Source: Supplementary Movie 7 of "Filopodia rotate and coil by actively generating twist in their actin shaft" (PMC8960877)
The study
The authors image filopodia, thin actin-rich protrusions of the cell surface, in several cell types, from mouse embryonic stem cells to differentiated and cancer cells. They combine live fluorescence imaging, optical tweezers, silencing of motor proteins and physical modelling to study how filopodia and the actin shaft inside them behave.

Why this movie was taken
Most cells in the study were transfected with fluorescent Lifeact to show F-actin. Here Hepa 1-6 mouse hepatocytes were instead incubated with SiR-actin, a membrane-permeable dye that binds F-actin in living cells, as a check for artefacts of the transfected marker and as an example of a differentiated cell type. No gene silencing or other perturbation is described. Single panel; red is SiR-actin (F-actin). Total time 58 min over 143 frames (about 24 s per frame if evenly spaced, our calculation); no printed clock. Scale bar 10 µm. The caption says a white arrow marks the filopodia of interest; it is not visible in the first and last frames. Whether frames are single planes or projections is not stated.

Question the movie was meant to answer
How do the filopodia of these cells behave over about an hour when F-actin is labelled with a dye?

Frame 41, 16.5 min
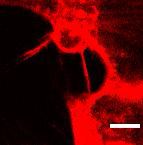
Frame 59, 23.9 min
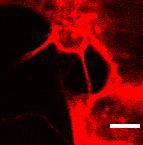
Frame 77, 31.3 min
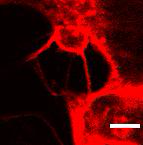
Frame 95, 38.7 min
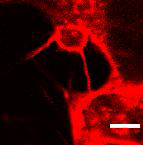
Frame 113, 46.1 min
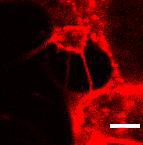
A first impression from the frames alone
The actin-bright hook vanishes as its shaft becomes straighter and brighter, as if a stored curl was paid out. Seen: a 2-4 µm bright hook forms at 26-28 min, stays near the base of a much fainter shaft, moves toward the margin by about 38 min and is gone by about 41 min, when the shaft swings upright and looks brighter over much of its length. Established: a twisted filament bundle under torsion can buckle into a hook or coil, which packs extra contour length into a small spot. Inference: the hook could hold slack shaft and twist that unwind on release. Alternatives are a steep shaft seen partly end-on that then tilts into the focal plane, or local actin assembly.

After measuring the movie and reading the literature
Bright filopodium base flickers; no curl unwinding shown
In one liver-cell filopodium a bright bent patch at the root comes and goes twice, and its brightness does not pass into the shaft as a stored, unwinding curl would predict; swinging in and out of focus is the likelier cause but is untested.

What is untested comes first: no z-stack exists for this movie, so neither a coil nor a tilt can be shown. Everything below concerns one filopodium in one movie.

The lower hepatocyte carries a long, thin, mobile filopodium. At 25.9 min (frame 64) its root becomes a bright segment, kinked at frames 64-68. That part of the observation is real: the peak in a fixed box rises from 62-90 to 228 by frame 71, while a neighbouring actin bridge stays constant and drift is under one pixel. At 41-42 min the root is dim and the shaft bright and steep. That is real too.

The story linking the two is not supported. The bright root is not one lasting hook. It fades at frames 79-81 (about 32.5 min; peak 82-94), when the shaft already looks long, and is back to 211-238 by frames 83-84. It then persists as a compact spot until about frame 101. A curl paid out at 32 min should not refill within about a minute.

I ran the test the first reader suggested. Root plus shaft is not constant: 5056 at frame 80, 10842 at frame 100 with the root still bright. Between frames 94 and 100 the shaft gains about 4200 units without clear loss at the root. Visible length does not grow (hand-placed ends). Two intervals do fit a transfer: frames 72-78, where the sum is nearly equal, and 100-102. They do not make a consistent sequence.

The simplest reading is a bent filopodium swinging through a thin optical section. I tested one prediction, that the shaft should be wider when dim. Frames 92-100 agree (3.0 narrowing to 1.3 µm while it brightens), but frames 70-76 (dim, narrow) and 102-104 (bright, wide, next to a second filament) do not, and overall there is no relation (rho -0.22, p 0.39). I have therefore lowered tilt to about 60% and left more room for a true bend or a real local change in actin.

In the companion Hepa movie bright bends recur, and one kink slides into the cell edge while its shaft gets fainter, the opposite of pay-out. Pay-out was seen in 0 of 4 other movies.

The source paper reports rotation in this movie and twist-driven coils in other cells, not this hook. Kinking filopodial bases are known in growth cones. What remains is a bent, sweeping filopodium, close to what the paper is about. A fast z-stack would settle it.

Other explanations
1. Torsional curl that stores slack and pays it out: about 9%. FOR: real kink at 64-68; base falls while shaft rises at 72-78 (sum nearly equal) and 100-102. AGAINST: at frame 80 the total drops to 5056; the base refills in about 1 min; the shaft gains about 4200 before any clear base loss (94-100); no gain in visible length; no resolved loop. A section cannot measure total actin, so this fails to support it rather than excluding it.
2. Twist- or compression-driven bend near the root without measurable stored slack, as main cause: about 20%. FOR: kink at frame 64, kinks in Movie 6, 3D coils in the paper's Fig. 4d. AGAINST: brightness changes without visible shape change; no 3D shape or handedness readable.
3. Local actin assembly/disassembly, or a real local thickening: about 9%. FOR: localised signal, and the mixed width test leaves room for real dimming. AGAINST: near-complete loss and recovery within 1-2 min (78-84), along with a change of direction.
4. Display, bleaching, drift or compression artefact: about 2%; controls in checks. A second thin filopodium does contaminate the root or shaft at frames 93-104, and could inflate the late totals.

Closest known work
Nearest: PMC8960877 (opened; source). Same: twist-driven bending and coiling of filopodia, with 3D tracks; and rotation in this very movie. Differs: no release of a coil or actin transfer to a shaft in the passages read.
PMC9068697 (opened by passages): growth-cone filopodia bend, kink and wave at a flexible cofilin-rich base. Same: bending of the proximal part of a moving filopodium. Differs: neurons, other marker, cofilin not imaged here.
PMC3605414 (abstract only): theory of helical bundles in filopodia.
Left as new: only the description of a bright, bent root flickering twice in one Hepa filopodium. An earlier paper of this group on helical buckling and traction is recalled from memory, was not found and is not used as a test.

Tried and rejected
Conservation of base plus shaft (failed; two-fold range). Base-shaft correlation (weak, not significant). Shaft width against brightness as a defocus test, with a blurred-bridge control (mixed: supports tilt at frames 92-100 only); my earlier statement that the shaft is generally broad when dim is withdrawn. Jittered paths and a path-free box (both give two episodes). Drift, bleaching, saturation, duplicates (do not explain it). A row-peak measure in Movie 6 was too crude and contaminated by debris, so only its images are cited. Literature searches gave no direct match in openly licensed papers.

